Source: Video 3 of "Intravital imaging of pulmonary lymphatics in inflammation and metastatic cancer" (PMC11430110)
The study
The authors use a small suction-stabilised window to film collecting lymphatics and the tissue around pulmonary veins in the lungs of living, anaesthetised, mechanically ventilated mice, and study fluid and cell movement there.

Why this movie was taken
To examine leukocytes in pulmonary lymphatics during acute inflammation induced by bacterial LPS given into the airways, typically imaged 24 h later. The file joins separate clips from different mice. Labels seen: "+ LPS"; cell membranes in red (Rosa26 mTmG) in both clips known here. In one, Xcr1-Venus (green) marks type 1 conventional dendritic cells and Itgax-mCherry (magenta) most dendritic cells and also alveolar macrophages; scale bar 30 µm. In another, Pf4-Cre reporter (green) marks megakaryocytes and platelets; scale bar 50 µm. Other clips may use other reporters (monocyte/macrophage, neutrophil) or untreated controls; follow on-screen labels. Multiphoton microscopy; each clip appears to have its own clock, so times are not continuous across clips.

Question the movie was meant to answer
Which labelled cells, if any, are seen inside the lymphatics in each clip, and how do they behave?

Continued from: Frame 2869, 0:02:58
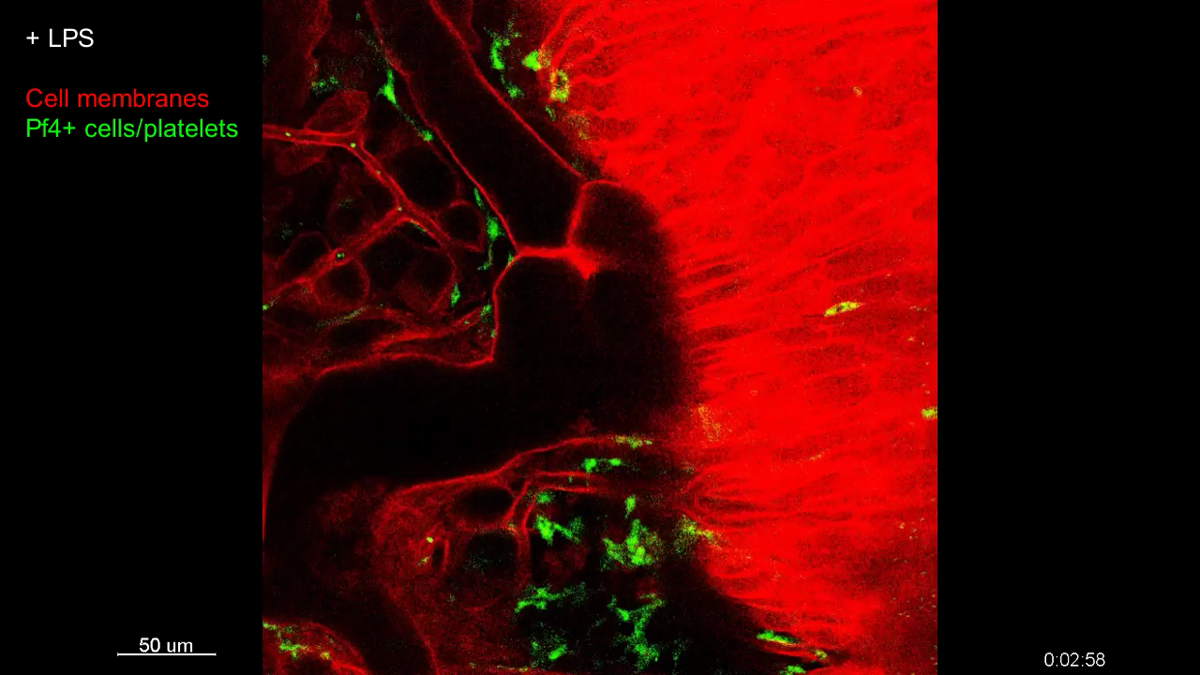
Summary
Collecting lymphatics beside pulmonary veins drain the LPS-inflamed lung. Pulsing lymph carries immune cells, and valves favour one-way passage. The clips come from five mice with separate clocks.

In the Xcr1/Itgax clip, Itgax⁺ cells entered a nearly empty lumen within a second of 1:16, followed by Xcr1-Venus⁺ cells and clusters. Cells crossed the valve from about 1:22, surging at up to roughly 350 µm/s, with pauses and slight reversal (1:34.564). In the Csf1r clip, one positive cell lingered near the wall and was then swept to the valve (2:46–2:59); another was followed across it (3:23–3:34). One neutrophil entered quickly, slowed along the wall, then stepped back upstream and vanished (9:12–9:21); in blood, others held position or probably rolled. Alveolar macrophages stayed in the airspace region while the Prox1⁺ vessel repeatedly narrowed and recovered (0:00–2:01). Pf4⁺ cells stayed outside the lymphatic (2:12–2:58) while reporter-negative cells passed through. Kinks and narrowings mostly involve neighbouring tissue too, so breathing or heartbeat probably moves the whole region; active lymphatic contraction is not shown.

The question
The movie answers partly. Dendritic-lineage cells are clearest: Itgax⁺ cells, some with Xcr1-Venus, and Xcr1-Venus⁺ cells were carried through the valve (1:22–1:37), though Itgax alone does not exclude macrophages. Csf1r⁺ cells also travelled in lymph and at least one crossed (about 3:33). A single neutrophil approached a valve but was not seen to cross. No alveolar macrophage (0:00–2:01) or clear Pf4⁺ cell (2:12–2:58) appeared in lymph, but brief passages between samples could be missed. Most cells were carried in bursts; a Csf1r⁺ cell and the neutrophil instead lagged near the wall while other cells passed them, which fits transient adhesion but does not prove it. I saw no untreated control, so the movie cannot show that LPS caused this traffic.

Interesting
1. Lymph surged, paused and briefly reversed as the lung moved (1:34–1:37). Ventilation may pump lymph, with valves turning oscillation into net export. The oscillation is well supported, its cause only moderately. Test: track injected beads against ventilator and ECG signals, changing breathing rate or pausing ventilation.

2. Csf1r⁺ cells and the neutrophil crept near the lymphatic wall (about 8–16 µm/s); membrane-only cells overtook the first Csf1r⁺ cell and the neutrophil, before each moved off abruptly. Brief tethering and release is the simplest reading, with moderate confidence for the neutrophil and less for the Csf1r⁺ cells, which sometimes seem to sit clear of the wall. Test: compare with inert beads at equal wall distance, then block ICAM-1, integrins or selectins.

3. Branched Pf4⁺ cells cluster beside the lymphatic and venous muscle and keep their arrangement (2:12–2:58). They are probably resident perivascular macrophages rather than megakaryocytes, since Pf4-Cre also marks other blood lineages (PMC3531453); confidence is moderate. Test: stain for CD41, CD206 and LYVE-1, and compare untreated lungs. Depleting them could show whether they affect lymphatic leakiness or cell traffic.

